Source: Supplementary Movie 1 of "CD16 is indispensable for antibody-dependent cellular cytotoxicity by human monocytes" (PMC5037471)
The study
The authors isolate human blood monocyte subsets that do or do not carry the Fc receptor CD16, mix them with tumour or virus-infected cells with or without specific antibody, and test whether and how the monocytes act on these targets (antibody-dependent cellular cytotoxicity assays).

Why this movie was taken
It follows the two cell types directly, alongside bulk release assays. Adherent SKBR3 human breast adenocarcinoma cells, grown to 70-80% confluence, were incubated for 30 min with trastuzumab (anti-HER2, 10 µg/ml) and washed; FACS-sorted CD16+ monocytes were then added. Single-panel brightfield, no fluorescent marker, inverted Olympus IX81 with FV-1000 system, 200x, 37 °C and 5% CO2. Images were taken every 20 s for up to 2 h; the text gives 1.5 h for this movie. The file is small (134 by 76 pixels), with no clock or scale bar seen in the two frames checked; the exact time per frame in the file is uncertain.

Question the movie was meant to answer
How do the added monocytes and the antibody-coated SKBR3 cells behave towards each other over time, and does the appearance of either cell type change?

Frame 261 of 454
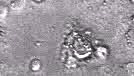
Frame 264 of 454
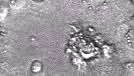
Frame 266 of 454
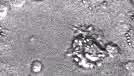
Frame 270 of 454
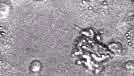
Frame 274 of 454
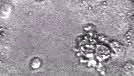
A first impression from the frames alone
After a long contact the spread tumour cell lets go in one recorded step, and its body lands at and beyond the contact side. Seen: at frame 259 the cell is spread with ordered granules and an active refractile contact. At 261 it is a fully blebbed, compact mass whose centre lies past the old contact, over ground that had looked empty, and the opposite side is completely vacated. Nearby round cells and the neighbours' granule chains barely move, so this is not a stage jump. Inference: the rear adhesions failed almost together and stored tension pulled the body toward a surviving anchor, either a thin invisible lamella or the monocyte's own grip. Slow lysis would not be expected to look like this. It suggests a mechanical threshold in antibody-dependent attack: damage or pulling accumulates unseen, then adhesion fails all at once. A gap in the recording is not fully excluded.

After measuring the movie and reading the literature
Attacked tumour cell snaps sideways within one frame
In the one filmed cell, after about an hour of contact with an immune cell, an antibody-coated tumour cell shrank into a blistered ball and jumped more than 10 micrometres sideways between two consecutive pictures, and the immune cell moved with it.

What cannot be tested comes first. There is one movie, one fully framed target and one event (1 of 1), with no raw timestamps, antibody-free control, adhesion marker or death dye. Cause and mechanism are untested.

What is seen is firm. A spread, trastuzumab-coated SKBR3 cell stays nearly in place under a CD16+ monocyte for about an hour, then becomes a compact blebbed body between frames 260 and 261. This is the largest image change and the largest centroid step, 22.9 px against a median of 1.0, about 13 um by the figure's bar. Its left edge jumps from 40 to 62 and creeps to 77 with a time constant of 3.3 recorded steps. The change was not wholly without warning: a slow drift and loss of textured area run through frames 220-260.

It is not a stage or focus jump. A long recording gap is unlikely, but only one region is informative, and it allows about one to four missing steps; the lower-right corner changes more than any ordinary interval and I cannot explain it. A loose cell and a speck moved the same way at the same moment. They could have been dragged by the retraction, or flow could have moved everything.

The first reader's interpretation is partly supported. Recoil of a tense cell after asymmetric loss of adhesion fits the jump and the slowing creep. The monocyte moved as far as the body, so it was probably carried and was not a fixed anchor, provided few frames are missing. No other anchor was seen. Simultaneous failure of all rear adhesions is not shown. Threads to the old left margin appear from about frame 340 and strengthen later, while the body drifts back left. They suggest surviving tethers, but they were not resolved just after the jump and may be new protrusions.

The paper reports detachment from 30 min and 'lytic cell death' by 1 hour. Figure 4B shows before and after, not the transition. The nearest work opened, on enzyme-released fibroblasts, gives time constants of seconds to tens of seconds, infers force-dependent bond breakage, and cites translation from asymmetric adhesion. Partial adhesion loss also triggers contraction and leaves retraction fibres. What remains new is the setting, one cell under monocyte attack; ten searches found no description of it. The next experiment is 1 s imaging with an adhesion marker and a death dye across many contacts, with and without antibody.

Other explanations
1. External flow, bump or collision peeled a weakly held cell: about 18%. For: lower-left cell and speck moved right and down in the same interval, lower-right corner changed without explanation. Against: firmly attached neighbours stayed put, and local retraction could drag loose objects. Cannot be separated here.
2. Missing raw frames hide a more gradual change: several minutes about 7%; 1-4 recorded steps perhaps 20% and compatible with explanation 1 above or the main one. For: no timestamps, and the paper's panel times do not fit an exact 20 s clock by my visual matching. Against: upper-left motile cells.
3. Monocyte actively pulled the target: about 7%. For: displacement is toward the contact side. Against: it moved as far as the body, and too fast for crawling if no frames are missing.
4. Apoptotic or lytic contraction as the upstream trigger: not testable without a death dye; compatible with the main reading.
5. Stage, focus or codec artefact: under 3% (the changed state persists).

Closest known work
Nearest: PMC4157833 (opened). Trypsin-released fibroblasts retract with sigmoidal kinetics, time constants about 8-30 s on stiffer gels, faster with contractility, with force-dependent bond breakage inferred; it cites earlier work that asymmetric adhesion makes cells translate. Same kinetics class; the trigger differs.
PMC10165398 (opened): partial adhesion loss triggers actomyosin contraction and further adhesion loss, leaving retraction fibres; Accutase on HeLa, slow and without blebbing.
PMC5037471 (opened): the source; reports detachment and rounding of this cell.
PMC6363688 (opened): neutrophil killing of trastuzumab-coated SKBR3; cites trogoptosis as mechanical membrane injury; the passages read do not describe detachment.
PMC9100202 (opened): monocyte contact killing filmed hourly, no antibody.
PMC8008054 (opened): NK ADCC every 3 min, lymphoma targets, no substrate detachment.
Left as new: only the setting (one SKBR3 cell under a CD16+ monocyte) and the timing at 20 s.

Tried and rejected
Stage jump, focus or brightness jump and an editing splice were rejected. A several-minute gap was tested by lag correlation: only the upper-left region discriminates, bounding it to about four steps; R and TR do not, and BR is anomalous. My first statement that there was no lead-in was wrong and is corrected by a check. Search for a right-hand lamella gave no clear edge. Monocyte template scores fall to 0.4-0.6 after frame 267, with a false hit at 270. The control area of the first thread measure also rises late because threads enter it. Textured area rises at the step although the cell rounds, because blebs add relief, so it is not a measure of spread area.

